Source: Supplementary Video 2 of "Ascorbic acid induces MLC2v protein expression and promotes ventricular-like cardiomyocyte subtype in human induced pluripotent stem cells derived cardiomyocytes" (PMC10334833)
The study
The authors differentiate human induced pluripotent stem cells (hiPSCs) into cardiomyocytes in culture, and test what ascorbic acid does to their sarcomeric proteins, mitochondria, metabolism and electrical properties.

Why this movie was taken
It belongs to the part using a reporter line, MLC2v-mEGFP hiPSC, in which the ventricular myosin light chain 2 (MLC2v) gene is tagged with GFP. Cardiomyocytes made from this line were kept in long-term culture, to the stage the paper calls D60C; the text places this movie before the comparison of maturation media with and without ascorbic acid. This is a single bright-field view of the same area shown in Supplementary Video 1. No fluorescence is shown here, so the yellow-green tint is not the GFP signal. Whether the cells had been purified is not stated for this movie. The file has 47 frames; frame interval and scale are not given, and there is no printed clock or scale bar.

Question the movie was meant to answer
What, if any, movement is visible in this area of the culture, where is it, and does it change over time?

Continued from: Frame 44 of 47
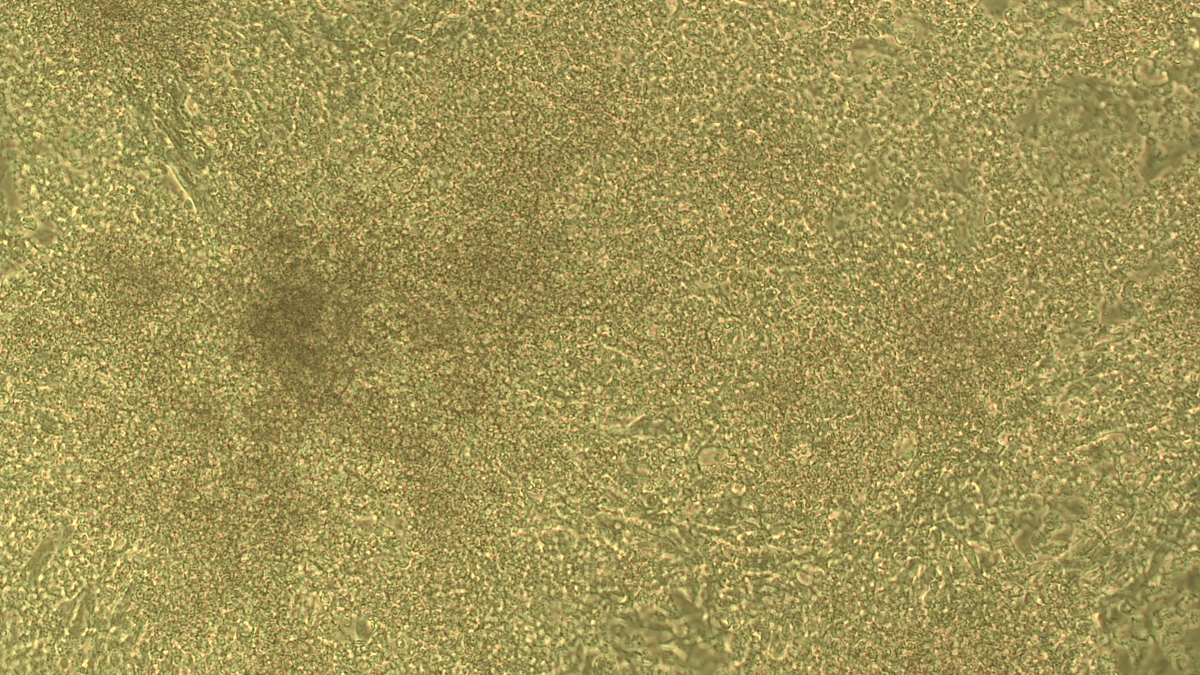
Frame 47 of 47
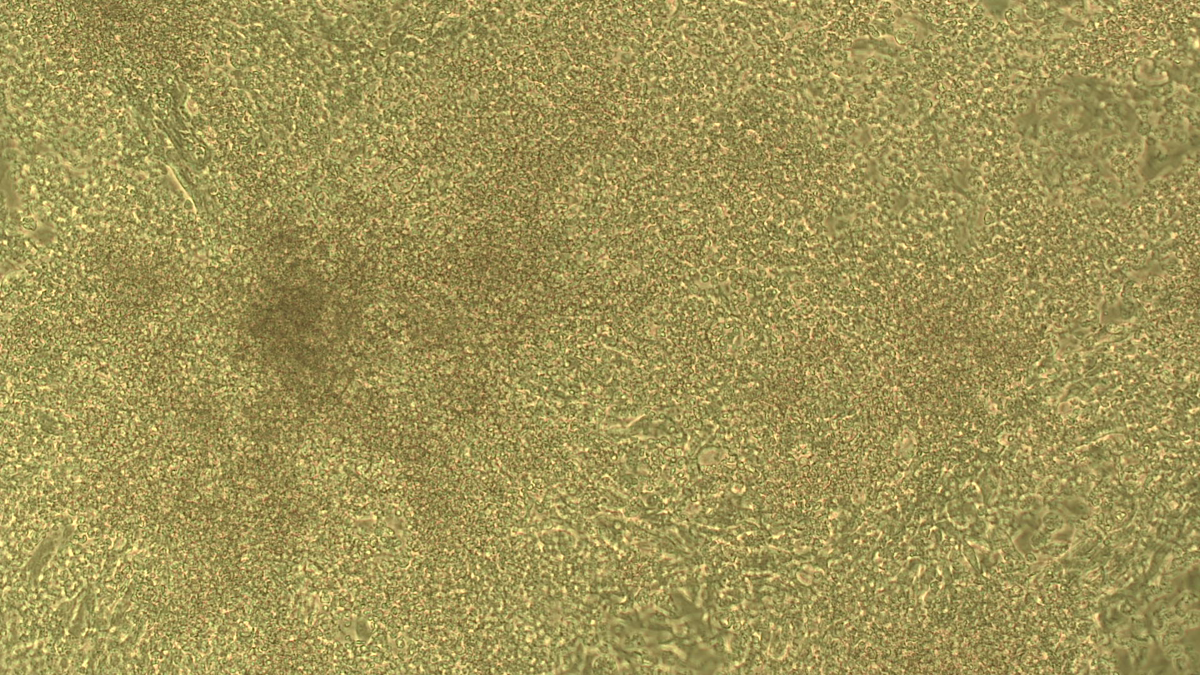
The cardiomyocytes end the movie at rest, with no contraction from frame 45 through frame 47. The mound, the slim elongated cell and the far-margin landmarks all hold their resting positions, which are the same as at the start, so five beats have left no measurable rearrangement. Cytosolic calcium is presumably low, and the next beat would not be expected before about frame 49.

Over the whole movie the culture contracted five times, starting in frames 4, 12, 21, 33 and 41. Each beat began in the sheet beside and below the mound, spread to most of the field within about one frame, gathered tissue toward the same few centres, and recoiled. The spacing of eight, nine, twelve and eight frames is repetitive but variable, unless the frames are unevenly spaced. The far margin joined every beat, while one plain stretch of sheet hardly moved in any.

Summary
This long-term culture is a dense sheet of cells from the MLC2v-mEGFP line, thickened into a dark mound and thinning toward flat islands and elongated cells. In cardiomyocytes generally, an action potential admits calcium, the sarcoplasmic reticulum releases more, and myosin shortens the sarcomeres until calcium is pumped away; gap junctions can carry the impulse to neighbours. Here the tissue contracts five times, starting in frames 4, 12, 21, 33 and 41, and rests in between. Each beat starts in the sheet beside and below the mound, which slides away from it and stretches the strip between, then involves about three quarters of the field within roughly one frame. Tissue is gathered toward the mound, toward cells beyond the slim elongated cell, and toward a patch in the far margin, shrinking locally by up to about 3% in area, and then recoils. The movements are smaller than one bright grain, so they are easy to miss by eye. The tissue ends where it began. Frame interval is unknown, so no beat rate follows.

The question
Yes, the area moves, and the movement is rhythmic contraction. It is strongest beside the mound at onset and, at the peak, at several centres that include the mound and the far margin; the pale rounded cell, the thin curved process and the flat islands are all pulled inward and released. One plain stretch of sheet between the mound's dark patches and the far flat island hardly moves. Over time the beats keep nearly the same spatial pattern. Onsets are eight, nine, twelve and eight frames apart, a repetitive but variable rhythm if the frames are evenly spaced. Supplementary Video 1, the fluorescence view of the same area, shows beats with the same pattern of movement, which rules out a compression effect peculiar to this file. Motion shows where tissue is displaced, not which cells generate the force.

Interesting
First, the sheet beside the mound leads every beat and then reverses while its neighbours still pull. In other monolayers on rigid plastic or glass, such multiphasic motion arises although action potentials are alike, probably from unequal cell strength and adhesion (PMC9299844). I am confident of the order, but not whether it marks the site of first excitation, since mechanical and electrical order can differ (PMC7511828). Fast voltage or calcium imaging with motion tracking would separate these; repeating it on a soft gel would test the substrate's part.

Second, the intervals vary, with one long wait before the fourth beat. This could be ordinary beat-to-beat variability or uneven frame timing; confidence is low with four intervals. A longer recording with known timing would test it, and adding ivabradine, which altered beat-rate variability in such cells (PMC6773847), could ask whether the HCN "funny" current helps set it.

Third, the mound is drawn inward and darkens slightly at each peak, and the plain stretch of sheet stays nearly still. Repeated inward pulling might help build the mound, or it may simply have been seeded densely; the origin is a guess. The still stretch could be non-muscle, uncoupled, firmly anchored, or balanced between opposing pulls. Staining for cardiac troponin T, vimentin and connexin 43 would address the second, and following sister cultures for weeks with and without the myosin inhibitor blebbistatin would test the first.

